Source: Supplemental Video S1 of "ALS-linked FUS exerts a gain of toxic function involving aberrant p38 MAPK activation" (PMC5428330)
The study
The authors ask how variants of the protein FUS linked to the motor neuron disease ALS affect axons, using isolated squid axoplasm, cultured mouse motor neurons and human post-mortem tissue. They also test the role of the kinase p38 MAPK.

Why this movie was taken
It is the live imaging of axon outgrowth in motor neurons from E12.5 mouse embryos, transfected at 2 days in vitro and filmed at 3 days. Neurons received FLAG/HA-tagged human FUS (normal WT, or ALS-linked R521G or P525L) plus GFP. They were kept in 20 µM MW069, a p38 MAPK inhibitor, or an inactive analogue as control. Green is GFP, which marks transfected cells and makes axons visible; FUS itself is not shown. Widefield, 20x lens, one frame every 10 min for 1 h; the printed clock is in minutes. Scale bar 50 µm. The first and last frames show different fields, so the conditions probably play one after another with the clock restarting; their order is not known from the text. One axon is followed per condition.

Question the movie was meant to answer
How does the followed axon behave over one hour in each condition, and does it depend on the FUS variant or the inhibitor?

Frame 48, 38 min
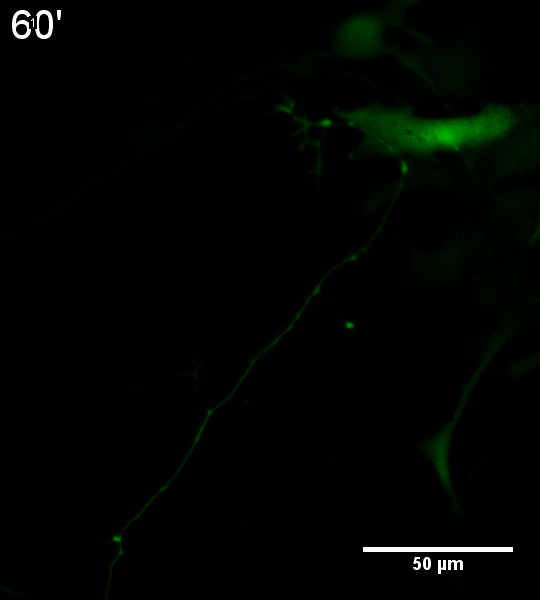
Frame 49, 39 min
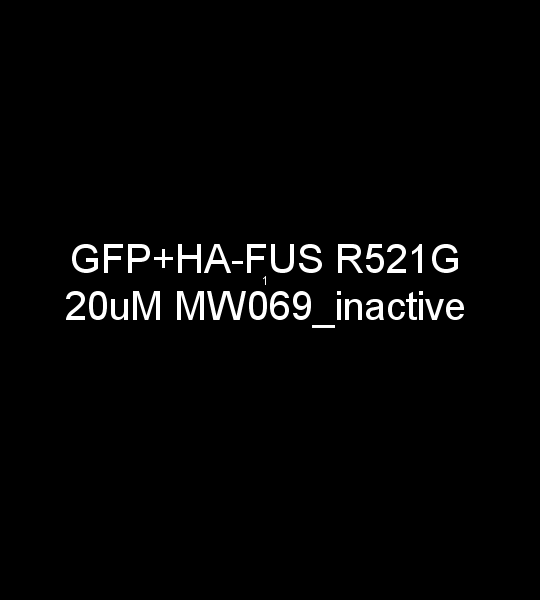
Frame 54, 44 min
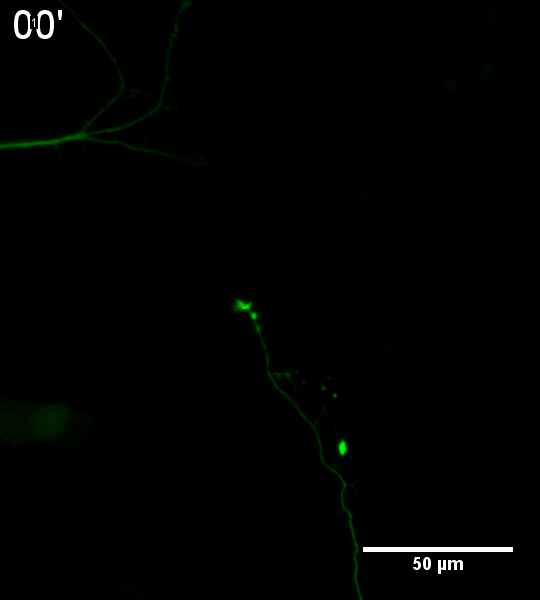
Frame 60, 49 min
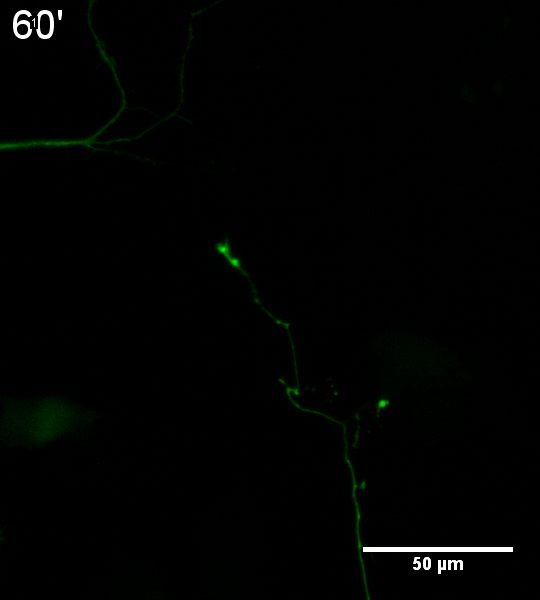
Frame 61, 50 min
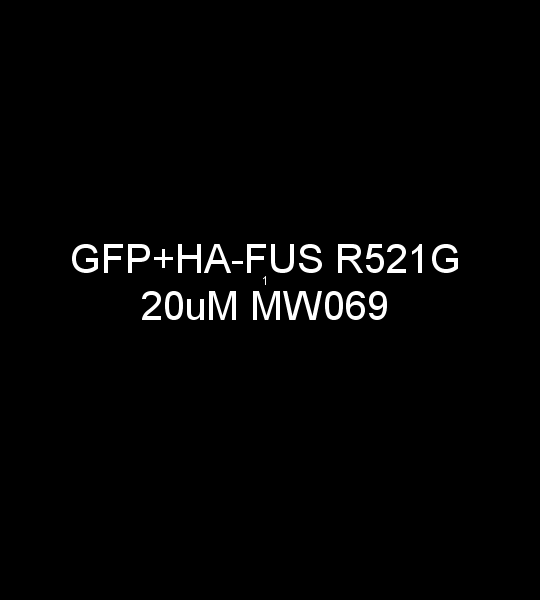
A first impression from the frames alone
The shaft, as well as the tethered body, is displaced toward a faint neighbouring cell, so an outside pull may cost this axon tip advance. Frames: the base of the side branch nearest the tethered body shifts roughly 10 µm toward the faint cell, mostly between 20 and 60 min, and bends from a gentle curve to a sharp corner. The kink farther along shifts several µm the same way. A dim cell elsewhere in the field stays in place, so this is not stage drift. The GFP-rich body moves in the same direction and the faint cell's margin becomes clearer as it does. Inference: the cell, or a branch attached to it, may be tugging the axon sideways, turning new shaft into zigzag. If so, the 20 µm tip gain from about 30 µm of added shaft is partly mechanical interference and not an effect of R521G on growth machinery. The distances are my estimates from the sheets.

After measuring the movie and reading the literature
Bent nerve fibre, possibly tugged once by side strand
One filmed mouse motor axon bends toward a bright bulb on a side strand in a way that fits a single brief tug, but its shaft moves no more than a healthy control axon's and the bending does not explain its slow growth.

Axons in culture are taut threads stuck down at scattered points, so a tug on a side branch can bend the parent shaft. The first reader suggested that a faint cell does this to an R521G axon and costs its tip some advance. The bending is real. The cause is untested, and the cost is not supported.

The middle branch point ends 10.0 µm to the right and the far kink several µm the same way, mostly after 20 min. The left dim cell barely moves, but across seven unfollowed objects the median shift is 3.3 µm right and 2.7 down. Corrected, the branch point has moved 7.2 µm. Two of two bystander corners move 8.3 and 5.6 µm, and the WT axon's shaft shifts by a median of 4.7 µm against 4.5 here. The size of the displacement is therefore ordinary. The zigzag is not: bends over 60 degrees occur in 4 of 7 frames here and in 0 of 10 first or last frames of the other clips.

A thin strand joins the shaft to a bright bulb. In one of six intervals, 20-30 min, the strand's foot moves 2.1 µm along the strand and nearly with the bulb. That fits a brief tug. Against it, foot and bulb move within 30 degrees of each other in only two of six intervals, the bend at the foot is no sharper then than at 10 min, and drift removes about 5 of the 13 px seen there. I put the tug at even odds.

The bulb travels about 20 µm to the faint cell's tail, with contact visible only at 50-60 min. The cell brightens earlier, so brightness is no evidence of transfer. As the strand is lost, the branch point moves right and down, at 93 degrees to the bulb's step: no simple recoil and no pull toward the cell. A dim process touching earlier cannot be excluded.

The tip does pause at 20-40 min while the shaft lengthens. But length in excess of base-to-tip distance rises by 7.3 µm here, and by 6.1 and 6.9 µm in the two WT axons, which advanced 46 and 73 µm. The other R521G axon also dwells, by eye, without a bulb.

The paper's Fig. 4 and the parts of text and supplement read do not show or mention this. Side protrusions pulling on shafts are known (PMC5478281). What is left is at most one possible further example, in one axon; cutting the strand and a membrane dye would be needed to test it.

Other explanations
(a) The faint cell pulls the axon (0.12). For: bulb and the spot ahead of it end at the cell's tail, and the cell moves right about 24 px. Against: visible contact only at 50-60 min, after the bend; the later shaft step is not toward the cell. Earlier contact by a dim process cannot be excluded.
(b) If there is a tug, the bulb is a side-branch growth cone or swelling moving by itself (0.35). For: stalk, fine protrusions, moves before visible contact. Against: ends apparently separated from the axon; bulb is saturated and unidentified.
(c) Drift alone (below 0.1): about a third of the raw displacement. Against: neighbouring rows shift by 13 and 0-1 px in one interval, though one lower row shifts 4 px.
(d) Mechanical cost explains slow growth (0.03). For: the tip moves only from 14.6 to 15.2 µm raw at 20-40 min while traced length gains 8.6 µm. Against: length minus chord rises 7.3 µm here, but also 6.1 µm in WT + inactive and 6.9 in WT + MW069, which gained 46 and 73 µm; fully straight, this tip would have gained about 28 µm. The other R521G axon (MW069) also dwells for about 40 min before advancing, by eye, with no length lost to bending.
(e) Bulb GFP passes into the cell: against, the cell brightens before contact; focus change or rising GFP is simpler.

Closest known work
Nearest: PMC5478281 (opened, passages). In mouse olfactory axon cultures, thin lateral protrusions from shafts attach to nearby axons and pull on them, and displaced shafts relax sideways. Same: a thin side process deflecting a taut shaft. Differs: the partner is another axon. Left as new: at most one motor-axon example with a bulb that reaches another cell.
PMC4532915 (opened, passages): review of axon tension, needle displacement and towing by migrating targets. Same: outside pull acts on axons. Differs: pull along the axon.
PMC9889886 (opened, passages): precursor glia ingest axon branches, in fixed cortex. Same: neighbour taking branch material, if that happens here. Differs: no mechanics.
PMC7076157 (opened, passages): glia and growth cones; no sideways pulling in the passages returned.
PMC5561127 (title and opening only): outside forces extend zebrafish axons.
Searches; other papers might exist outside them.

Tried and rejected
My first version said rows 500-520 moved 0-1 px and that a sharp apex marked the tug; row 510 moves 4 px and the bend angle is not a unique peak, so both were withdrawn. Automatic tracks of kinks and bulb: low match (0.57 for the bulb, 0.64 and above for the kinks), replaced by hand-read points and a thresholded bulb centroid. The first WT drift correction (12.3 µm) used a wrongly located dot; redone. Total faint-cell brightness not used because the bulb enters the box. Drift estimates for the other clips disagreed between landmarks in most clips, so their shaft shifts are uncorrected and not compared. Repeated frames: none in this clip.

